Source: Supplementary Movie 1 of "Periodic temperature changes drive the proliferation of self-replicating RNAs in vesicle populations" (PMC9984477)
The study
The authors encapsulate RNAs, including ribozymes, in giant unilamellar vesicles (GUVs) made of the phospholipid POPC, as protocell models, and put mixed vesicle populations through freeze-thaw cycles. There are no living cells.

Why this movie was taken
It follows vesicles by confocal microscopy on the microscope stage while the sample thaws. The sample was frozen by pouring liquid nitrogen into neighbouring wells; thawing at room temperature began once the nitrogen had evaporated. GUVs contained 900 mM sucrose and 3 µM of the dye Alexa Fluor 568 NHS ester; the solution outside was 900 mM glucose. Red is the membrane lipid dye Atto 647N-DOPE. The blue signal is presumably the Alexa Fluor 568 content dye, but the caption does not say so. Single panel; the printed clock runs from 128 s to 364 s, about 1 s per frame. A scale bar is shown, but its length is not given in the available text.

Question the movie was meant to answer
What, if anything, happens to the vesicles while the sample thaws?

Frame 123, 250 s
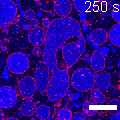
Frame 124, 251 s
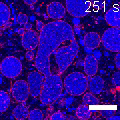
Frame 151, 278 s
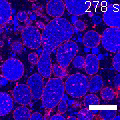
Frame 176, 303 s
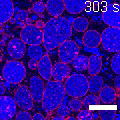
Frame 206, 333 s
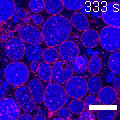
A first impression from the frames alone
Three bridges close in turn and the products round up while keeping similar dye. The bridged body at frame 123 shows a gap at the waist and a membrane-lined seam at the flap by about frame 142. The limb separates around frames 156-162. The separated bodies keep similar dye, and the trunk and limb lose their tapered ends by frames 189-206. POPC vesicles have no division machinery, so sequential closure without visible leakage needs a physical drive. Excess membrane allows necks but does not by itself explain scission. Fine tethers or links at other depths remain possible.

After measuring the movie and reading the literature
A giant vesicle breaks up during thawing
In one movie, one large lipid vesicle in a thawing sample is cut by three closing bridges into at least four dye-filled bodies, though a membrane strand remains for a time and the image cannot prove that every link is broken.

The first reader saw a large vesicle break up during thawing: three bridges close, the products keep similar dye, and they round up. In this one vesicle, 3 of 3 bridges do gain a membrane barrier in the imaged plane. What cannot be tested here is whether any bridge is truly cut, since there is no z-stack or bleaching, and what drives it.

Before frame 123 the trunk, limb and lower body share an open lumen; the flap's path is slightly more membrane-rich, as expected beside the infold. By 126-128 the waist and flap barriers equal those between two vesicles that merely touch, and they stay so. The limb bridge follows at 154-156. The dye channel agrees that the limb is last but leaves the flap apparently filled until about 149-152. Dye cannot settle this, because touching vesicles can look equally filled, so the order of waist and flap is open.

Focus is the serious threat. A round neighbour shows the plane drifting and being reset near 141-148 and 173-178, and the field jumps between 123 and 124, just as the waist barrier appears. Drift did make the limb bridge look closed at 133-138, and it reopened on refocus. The waist and flap barriers did not reopen, and the limb closed while focus was steady. A focus artefact is therefore unlikely to explain the whole sequence.

Complete separation is doubtful. From 142 to 174 a strand brighter than ordinary membrane links the flap's tail to the junction of the lower body and a neighbour; it disappears from view while the plane is moving. A thin tube would be invisible at this resolution. Limb and trunk become clearly rounder while an unrelated vesicle does not; flap and lower body do so unevenly. Dye stays level, which argues against large leakage, but unrelated vesicles match it.

The likely account is excess membrane left by osmotic change, an infold that makes lobes, and bridges that shut. The osmotic cause is the authors' inference and is not measured in this movie. The reader's caution that excess area alone does not explain scission is fair: osmotic cycles give bleaching-proven fission of protein-free vesicles, but as inward buds, and outward division has used added curvature from bound protein.

The event is what the movie was published to show. Its caption calls it fragmentation, and Supplementary Fig. 17b prints this vesicle at four stages. Only bridge timing and the strand are extra. Movies 2 and 3 show ice damage and do not repeat it.

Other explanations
1. Focus drift alone makes joined lobes look separate. For: drift falsely closed the limb bridge at 133-138; waist timing coincides with the 123/124 jump. Against: red barriers at waist and flap persist through two resets; limb closes at steady focus. About 7%.
2. Visible lumens closed, bodies still joined by unresolved necks or tubes. For: bright strand at 142-174, limb and trunk tips touching to about 175; about 0.36 micrometre per pixel, estimated from the 10 micrometre bar. Against: ends later round off, and the strand is not seen again, though it goes during a refocus. About 55% for at least one pair.
3. Squeezing by neighbours or residual ice. For: the field becomes crowded, some neighbours elongate. Against: limb and trunk round up while crowded; no ice blades as in Movies 2-3. About 20%; untested.
4. Always a cluster of touching vesicles. For: flap scores 41-49 and waist 47 at some early windows, slightly above within-body control, probably the infold. Against: trunk-limb 28-38 and waist 32-38 at 114-123 are at control level, and blue across all bridges is 0.85-0.95 at 110-123. About 3%.
5. Leak and reseal: flat dye argues against a large loss, but the test is weak.

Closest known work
PMC9984477 (source, opened): nearest; same vesicle, breakup and osmotic account. Left as new: only bridge-by-bridge timing and the strand, in 1 vesicle.
PMC10859933 (opened): osmotic deflation then inflation of protein-free GUVs, including POPC; bleaching shows complete fission of some buds. Differs: inward buds, no freezing.
PMC8785185 (opened): DOPC vesicles deform under glucose stress and form internal daughters on reversal; inward, no freezing.
PMC7021675 (opened): deflated GUVs form dumbbells with closed necks, then divide outward with curvature from bound GFP; no freezing.
PMC13737446 (opened): freeze-thaw rupture and content mixing of POPC GUVs; no neck-by-neck breakup in passages read.
PMC8252472 (abstract only): osmotic division of phase-separated GUVs.

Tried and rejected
Blue-only score: touching separate vesicles reach 0.79, so it cannot prove an open lumen; I report it because it disagrees with red on flap timing. First combined score: negative values near frame 180 came from a seed on membrane. Jittered seeds kept the controls apart except isolated within-body outliers (up to 74 in one jitter). My earlier claim that the flap seals before the waist is withdrawn. Area or volume conservation was not attempted since the plane moves. Watershed areas are unreliable for the limb at 143-152 and trunk after 226. Two dye-filled bodies appearing at the flap tail (176) and old limb neck (182-206) are not counted as fragments because they arrive with focus change or may be neighbours.

